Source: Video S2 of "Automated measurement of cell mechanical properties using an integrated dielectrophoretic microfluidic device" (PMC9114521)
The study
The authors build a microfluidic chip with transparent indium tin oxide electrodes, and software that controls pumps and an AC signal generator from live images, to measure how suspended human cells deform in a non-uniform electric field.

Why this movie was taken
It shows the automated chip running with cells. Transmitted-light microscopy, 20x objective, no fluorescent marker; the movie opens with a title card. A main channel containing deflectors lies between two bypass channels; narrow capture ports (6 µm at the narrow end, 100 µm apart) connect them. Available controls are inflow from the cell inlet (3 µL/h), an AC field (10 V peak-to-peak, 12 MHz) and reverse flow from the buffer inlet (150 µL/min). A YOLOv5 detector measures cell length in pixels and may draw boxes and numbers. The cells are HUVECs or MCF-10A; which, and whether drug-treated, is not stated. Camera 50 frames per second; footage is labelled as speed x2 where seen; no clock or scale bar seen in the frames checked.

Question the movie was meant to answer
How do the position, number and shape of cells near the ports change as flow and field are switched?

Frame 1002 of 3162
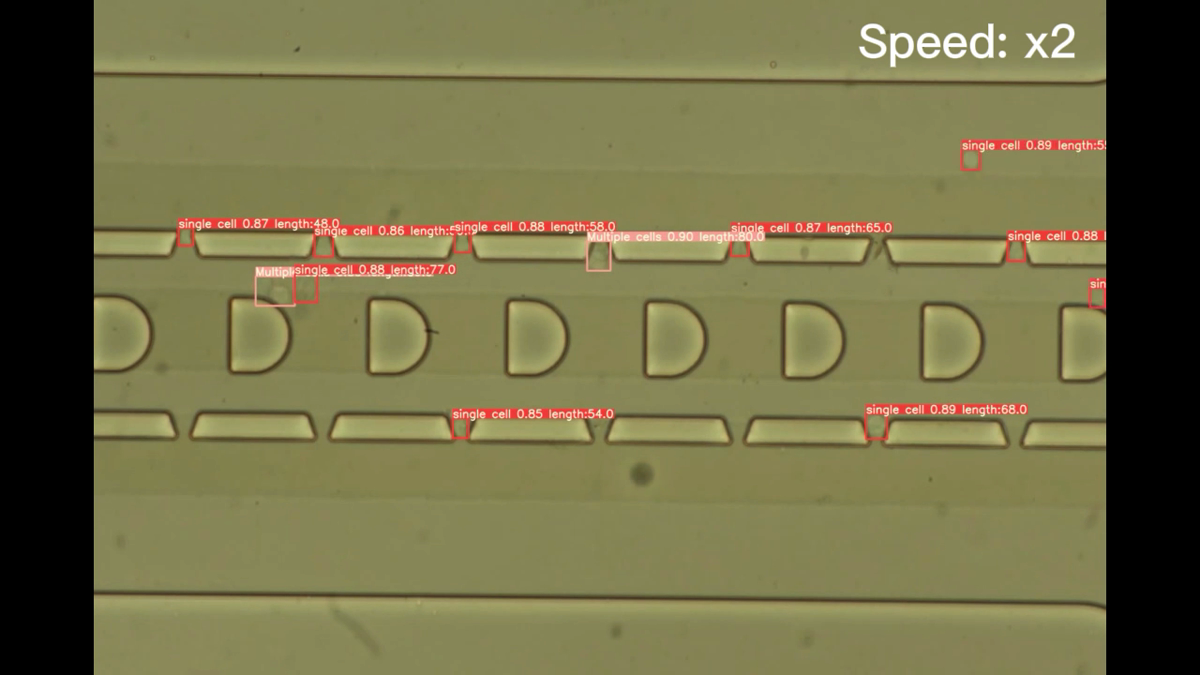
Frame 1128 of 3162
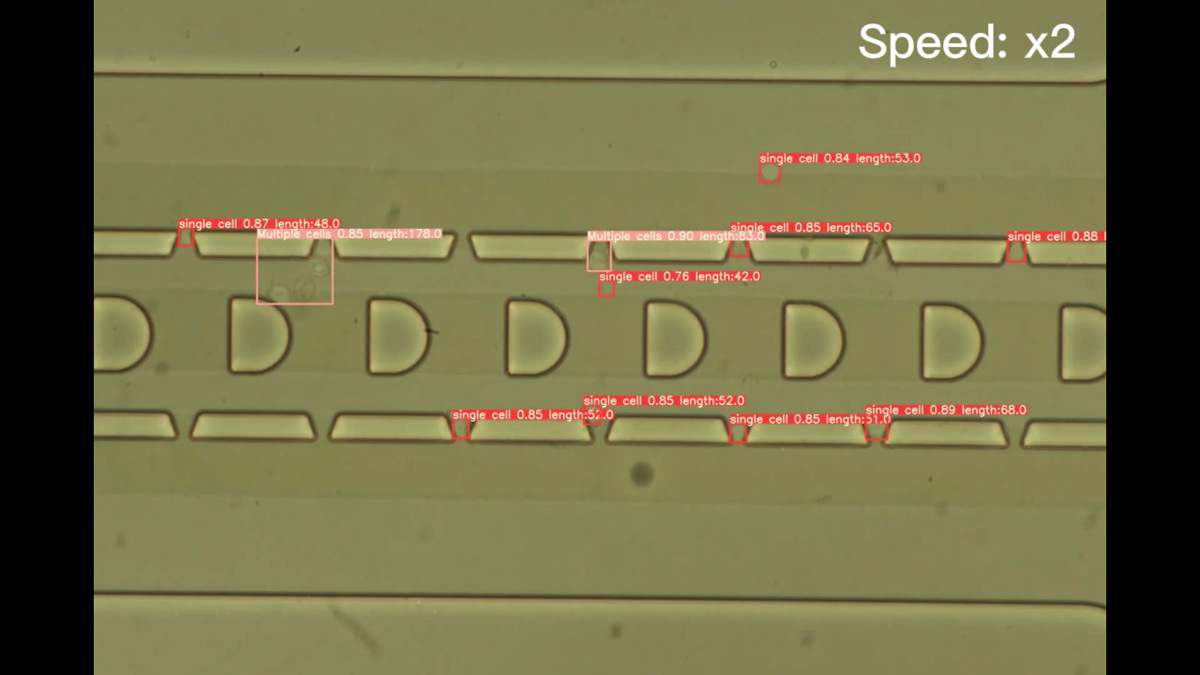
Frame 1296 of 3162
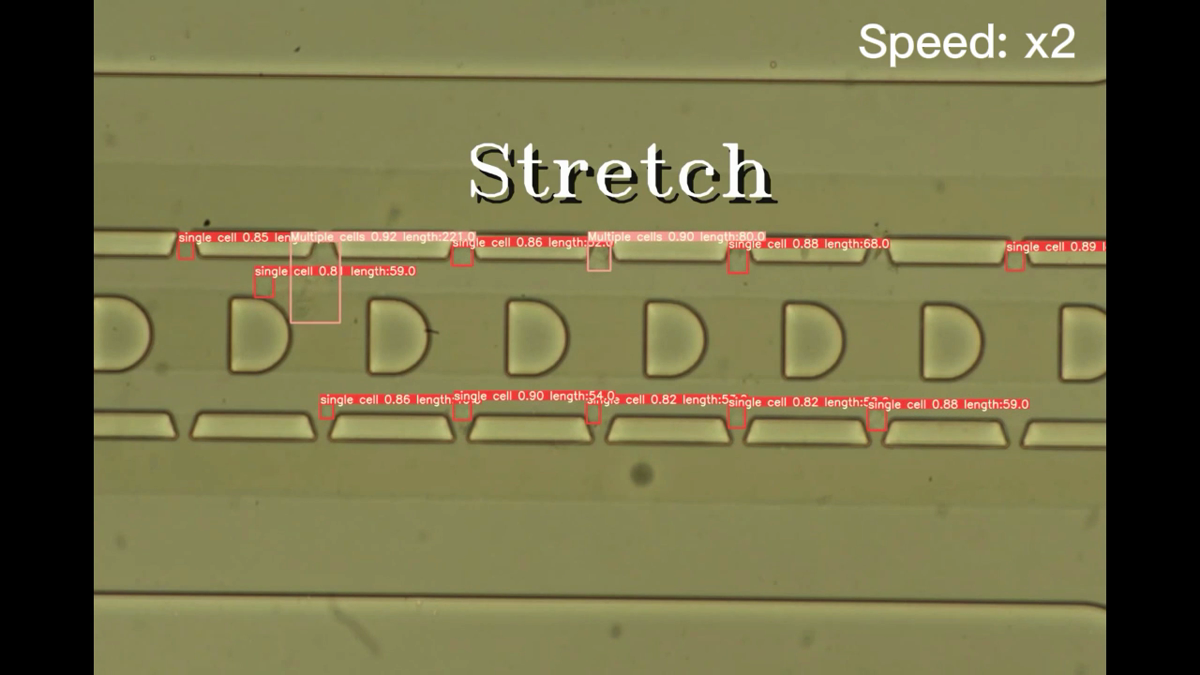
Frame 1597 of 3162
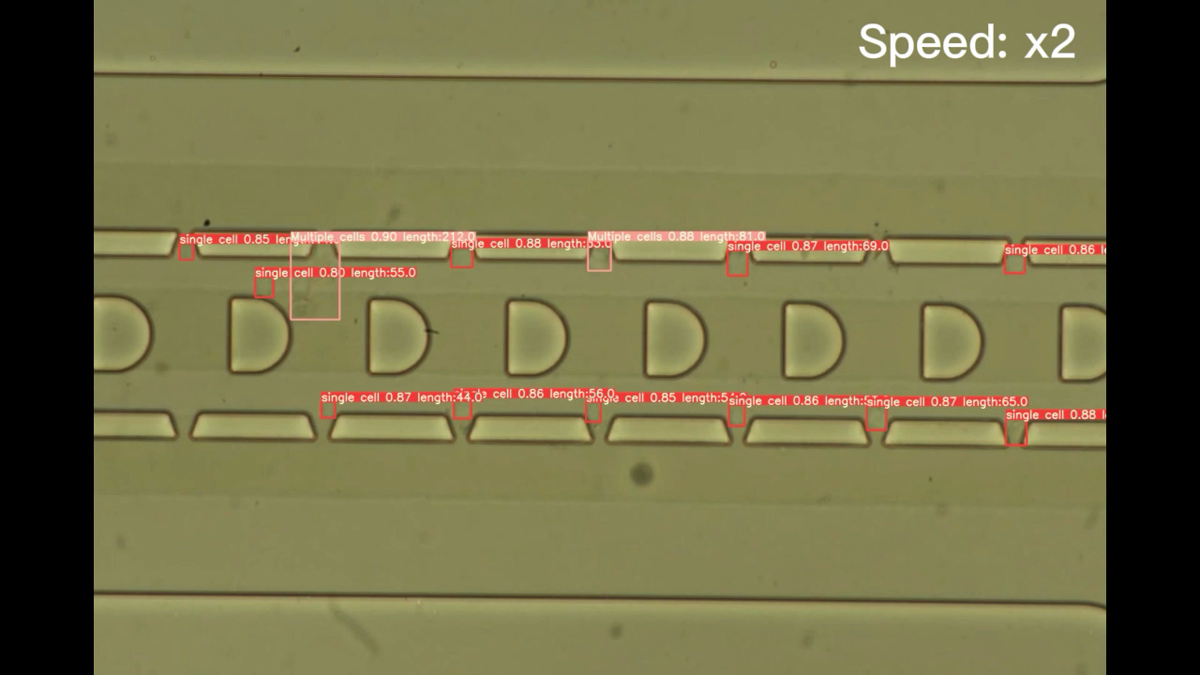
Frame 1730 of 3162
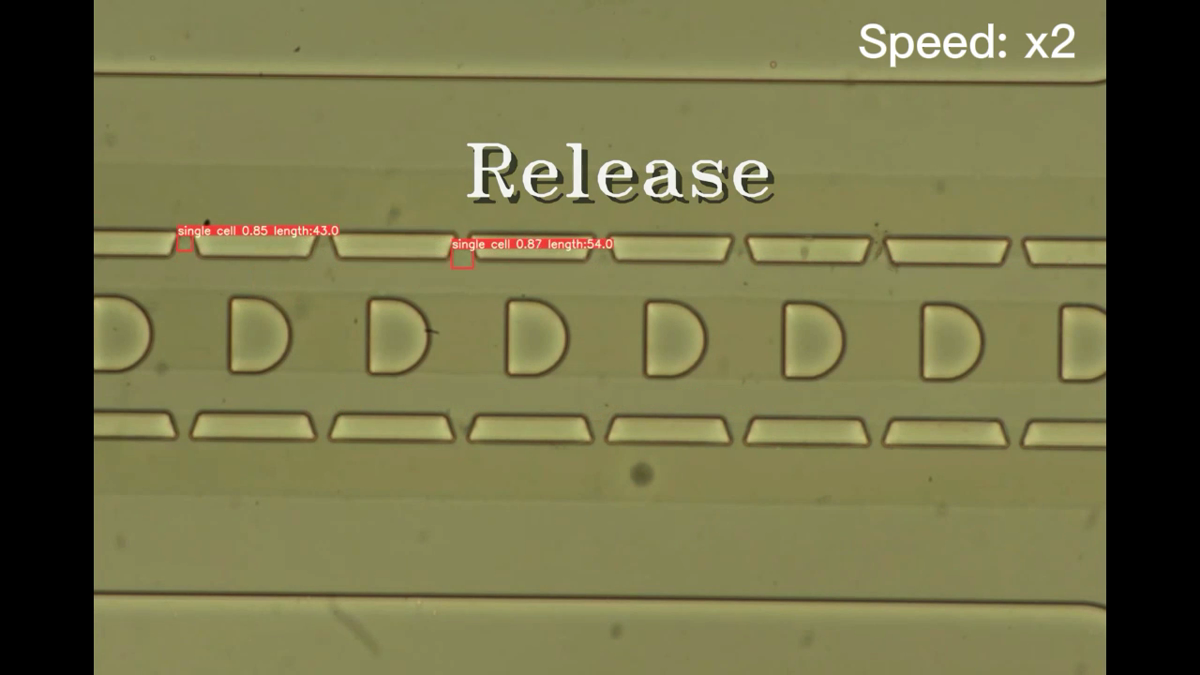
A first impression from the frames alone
A loose cell settles at the same mouth seat that trapped cells move out to, so the mouth may be an attracting position. Seen: as captives leave the narrow ends for the main-channel mouths, a cell appears at the mouth of a port empty at 1263. It stays there through 1354, 1444, 1534 and 1597, reading in the mid-40s. Cells thus reach a similar seat from both directions. Inference: relief of pressure explains captives moving outward, but not why a free cell stops at a mouth without entering the funnel. A balance of dielectrophoresis, leak flow and funnel contact near the mouth would explain both. This bears on the notes' main ambiguity of field versus pressure. It also matters because the background geometry suggests a field maximum in the narrow part, yet cells leave it. Weak inflow with wall contact or adhesion remains possible.

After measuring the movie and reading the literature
The "loose" cell was already in the trap
A cell that seemed to arrive from open fluid and stop at a trap's mouth had been sitting unmarked inside that trap for about a hundred frames, and it moved out with its neighbours when the stretch step began.

What could not be tested comes first. The movie has no run with field and flow switched separately, no field read-out, and only every sixth frame was decoded. The cause of any movement here is therefore inference.

The first reader saw a cell appear at the mouth of an apparently empty trap just as trapped cells moved out to their own mouths, and proposed that the mouth draws cells from both sides. The position is real; the arrival is not. The reader took an unboxed port as empty. Subtracting cell-free frames shows a faint, cell-sized disc inside that funnel from frame 1177 to 1273. Its contrast rises by 2.6 grey levels (z 6.2), while an empty port, the channel and the mouth stay flat. When the box appears at the mouth, the funnel texture falls. At the end of the stretch the cell returns to the disc's place. A swap of two cells within six frames is not strictly excluded, but is unlikely. This concerns one cell, the only one claimed.

One truly loose cell was found arriving during a stretch. It lodged deep in another funnel, not at the mouth (0 of 1). One case can neither establish nor refute an attracting seat.

What stands is a shift of captives: outward by at least 6 px in 17 of 19 readable port-cycles and back in 13 of 16, over both cycles. The exceptions speak against a rule for all cells: one captive never moved, one with a dark speck in its funnel barely did, and two left late.

A field pull against leftover inflow fits best. Pump 1 stops when the field starts, so pressure relief could give the outward step, but not by itself the return. One point counts against my reading too: by Fig. 2 the reverse pump starts as the field ends, yet cells first move inward. That needs a pump lag and leftover inflow, and neither was measured.

All six figures were opened. Fig. 1B and Fig. 5A already show field-on cells at the wide end of the port. In the nearest other paper opened, a field moves cells out of flow traps by negative dielectrophoresis. What is left as new is a missed captive and a count. The only other movie has no stretch step.

The lesson is modest: an unboxed port in this movie is not necessarily empty. One missed captive turned up in five well-covered lower ports, too few for an error rate.

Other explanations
1. A free cell drifted to the mouth and stopped (first reader). For: no box before 1279. Against: unboxed disc in the funnel from 1177, nothing left there afterwards. 0.04.
2. Already stuck at the mouth wall before the step. Against: mouth z -0.5. 0.01.
3. Outward move is pressure relief alone. For: pump 1 stops at the same moment. Against: it does not by itself give the inward return in 13 of 16. Not excluded, because pressures were not recorded and pump transients could move cells. 0.15.
4. The mouth attracts every cell. Against: 0 of 1 newcomer; 2 of 19 captives did not shift by 6 px. One newcomer is too few to refute a shallow seat; wedging or inflow may explain it.
5. Adhesion at the mouth. Against: 13 of 16 reverse. 0.05.

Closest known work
Nearest: PMC9114521 (opened), same movie; Fig. 1B and 5A already show captives at the mouth with the field on. Left over: only the counts here (17 of 19, 13 of 16), the missed captive, and one late arrival.
PMC7143322 (passages opened): field at 10 Vpp, 10 MHz moves single cells out of flow traps; same competition of flow and field, but negative DEP and full release, not a seat at the mouth.
PMC12138874 (passages opened): particles at constriction tips under positive DEP in AC fields, extra positions below 10 kHz; beads, no flow trap; the low-frequency effect should not apply at 12 MHz (inference).
PMC9863554, PMC8581963 (search openings only): AC-DEP trapping, constriction electroosmosis.

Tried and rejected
First scan for unboxed captives failed its positive control and does not count. A step scan passed it (finds 1177 at x=324) and flagged one more port, x=602 at about 547; in the picture that is a small dark speck, not a clear cell. Steps at 1933 compare frames across a long gap and were ignored. Ports 876 and 1014 gave only 39 and 34 unboxed frames and are poorly covered; the upper row was not scanned. So 1 missed captive in 5 well-covered lower ports, not an error rate.
Colour profiles could not place the electrode edge in the funnel. Hole-filling missed most boxes. The simple box-bottom reader picked up label text at some ports; a check replaced it for counts. Boxes at upper 324, 602 and 878 in cycle 1, and lower 462, upper 602 and 878 in cycle 2, could not be read in both windows.

